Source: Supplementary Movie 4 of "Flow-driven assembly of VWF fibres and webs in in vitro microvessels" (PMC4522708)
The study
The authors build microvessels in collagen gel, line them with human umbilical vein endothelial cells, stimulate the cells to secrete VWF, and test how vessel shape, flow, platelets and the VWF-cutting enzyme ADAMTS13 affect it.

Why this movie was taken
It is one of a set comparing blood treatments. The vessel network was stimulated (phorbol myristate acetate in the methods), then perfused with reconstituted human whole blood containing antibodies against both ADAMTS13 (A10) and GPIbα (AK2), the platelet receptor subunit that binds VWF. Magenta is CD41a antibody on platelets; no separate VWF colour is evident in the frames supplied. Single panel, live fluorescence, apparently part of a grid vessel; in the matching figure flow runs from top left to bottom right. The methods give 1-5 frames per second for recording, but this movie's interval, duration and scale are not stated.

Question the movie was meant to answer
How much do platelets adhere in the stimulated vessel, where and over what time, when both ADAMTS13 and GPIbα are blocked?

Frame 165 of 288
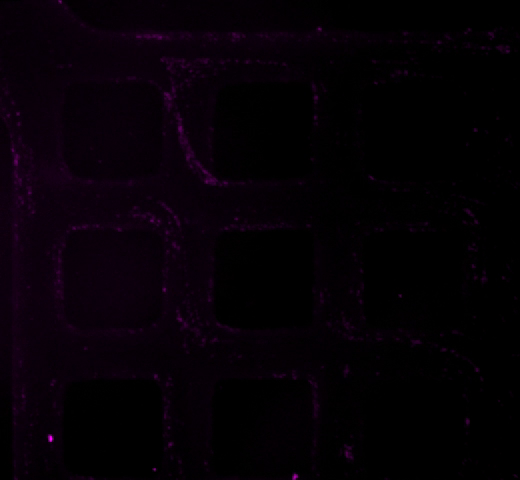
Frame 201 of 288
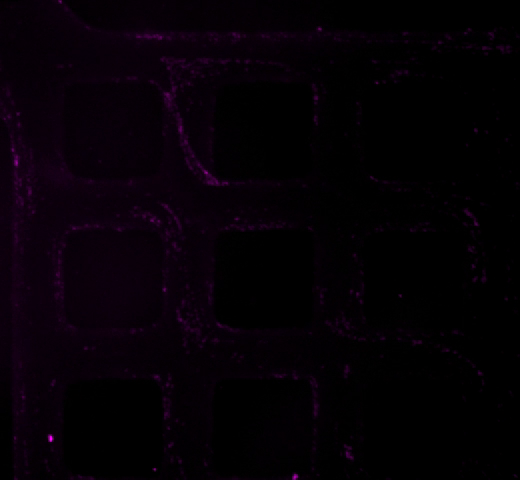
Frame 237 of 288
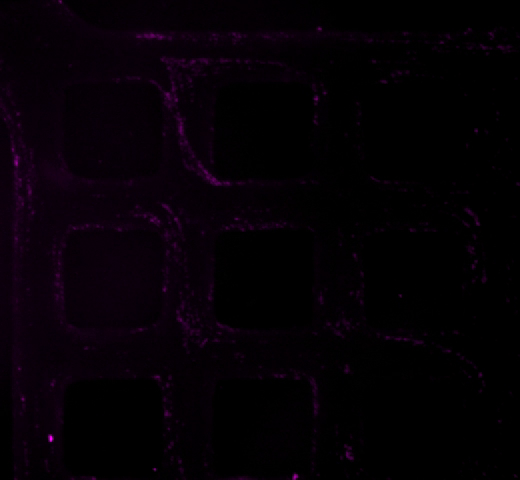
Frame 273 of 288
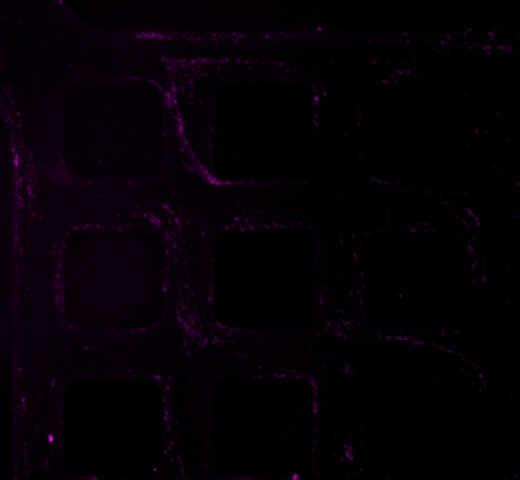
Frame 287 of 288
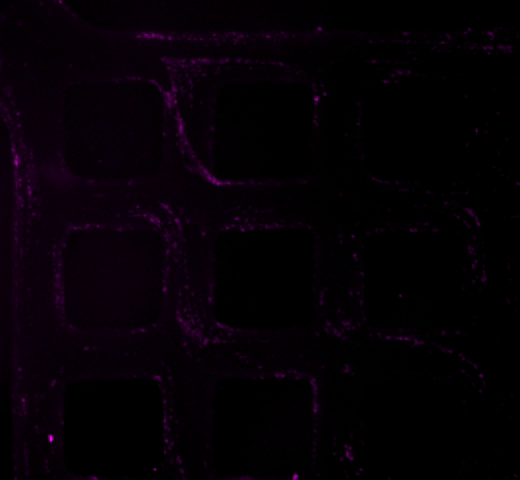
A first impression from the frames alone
A platelet-laden strand releases its upstream end in two separated steps and keeps its platelets. Seen (notes, frame-by-frame reading): the upstream end parts from the junction patch at frame 209, pauses, then draws back again at frame 220. The beads bunch into a shorter, brighter row with no loss of signal, and the row stays shortened to the end. Inference: the beads share one fibre. The pause suggests a second, weaker attachment that held until it too failed. Platelets binding along the line may have added drag until its upstream anchors gave way, so a strand spared from ADAMTS13 could be limited by anchorage instead of cutting. Established: flow stretches VWF strands held at the endothelium. The bunching could be elastic recoil or simply flow sweeping slack downstream; the two are not separable here.

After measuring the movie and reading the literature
Platelet-bearing strand comes loose in two jumps
In one model blood vessel where the VWF-cutting enzyme was blocked, the upstream part of a platelet-dotted line came loose in two sudden jumps about seven images apart and moved downstream with its platelet signal kept; why it came loose is untested.

Stimulated endothelium secretes VWF that flow draws into strands, and platelets decorate them. Here both the cutting enzyme and the main platelet receptor for VWF are blocked, few platelets bind, and single beads can be followed.

What cannot be tested comes first. VWF is not labelled, so a shared fibre is assumed from joint motion. Force, flow and platelet load were not measured, so the cause of release is unknown, and loss of an anchor cannot be told from a break in the strand.

The event itself is real, in one strand of one movie. With repeated frames removed, two abrupt shifts appear about seven images apart, perhaps 7 s if Fig. 6e's axis applies. First, two bright beads leave the junction patch and move 9-10 px downstream; they pause with 2 px of creep; then their signal disappears and equivalent signal appears up to 30 px further on. Gain balances loss in both jumps to about 10-20%, and landmarks stay still. Eight of 15 detector events in the movie lose signal without regain; five others show partial or full regain and were not inspected.

The first reader's two steps and retained platelets stand, with one correction: only the upstream part moves. The clump and outer beads shift by at most about 1 px.

Fold or recoil remains undecided. Motion is large at the free end and small a short way on, so uniform shortening of the whole segment to the clump fails. A bead sits at the same place before and after the second jump, suggesting that the freed beads passed it. But brightness order does not reverse as a fold predicts (4 of 10 frames), the bead spacing widened only briefly, and the clump region gained signal, which leaves room for every bead moving up one place. The reader's caution that these cannot be separated was largely right; I favour folding or sweeping only slightly.

Slow downstream creep before release fits a strand under load, but unreleased beads crept too.

Movie 1, with active ADAMTS13 and no blocker, has two similar single jumps. Abrupt retraction is therefore not special to blocked cutting, which speaks against reading this event as anchorage replacing cutting. The two-step form was found in none of the four other movies among the candidates viewed.

The source paper already reports strands detaching intact and strings being removed, and a review proposes shear-dependent release when attachments are lost. What is left is one finely resolved example of known detachment. Labelled VWF at a higher frame rate, comparing release with platelet load and enzyme activity, would test the cause.

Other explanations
1. Recoil or collapse without overtaking (A to 386, B to 394, C to 403, D into the clump): about 30%. For: clump gain, brightening at 386, unclear brightness order. Against: needs A to land on C's former place; uniform recoil of the whole A-to-clump segment fails jump 1.
2. Breakage or residual ADAMTS13 cutting instead of anchor loss: about 25%; not testable here. For: Movie 1, with active ADAMTS13, shows single jumps of the same kind. Against: A10 at 100 ug/ml (Methods).
3. Separate parallel strand sliding past C: about 15%; not testable without VWF label.
4. Replacement by new beads: below 5%; matched loss and gain in the same interval, 2 of 2 jumps.
5. Drift, focus, splice, compression: below 2%; landmarks stay. Frame 220 may be blur or a blend.
6. Platelet loading as cause: untested. Beads crept downstream before release, which fits a loaded strand, but outer beads that were never released crept too, and one strand gives no comparison.

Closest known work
Nearest, opened: PMC4522708 (source): strands detach intact, embolize and are trapped, and platelet strings are removed. Left as new: one tracked example, under double blockade, in which release has two stages and platelets are kept.
PMC11091309 (opened, passages only): review proposing shear-dependent release of ultralong VWF when attachments are lost; no such event shown in the passages read.
PMC8652131 (opened, passages only): strings anchored by an unknown mechanism, measured after fixation; no release dynamics in the passages read.
PMC5567343 (abstract only): reversible flow extension of single VWF molecules.
Nine searches of open titles and abstracts found no two-step release; classic flow-chamber papers were not reachable, so absence is weak evidence.

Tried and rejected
Rejected: uniform recoil of the whole line (clump and outer beads move at most about 1 px); bead replacement; drift or splice (repeated frames removed before timing); the tracker's upstream return of the clump, 101.4 to 99.6, since two-dimensional peaks give 415.2/418.9 to 416.1/419.7.
Came out against or undecided: brightness order does not support a fold; A-B widening after jump 2 was brief; gain at the clump leaves a non-overtaking account open. My earlier statement that C and D were unchanged was too strong and is withdrawn.
Not done: inspection of the 5 other main-movie events with gain/loss of 0.5 or more; physical scale (figure bars disagree); event rates across treatments (brightness and saturation differ).

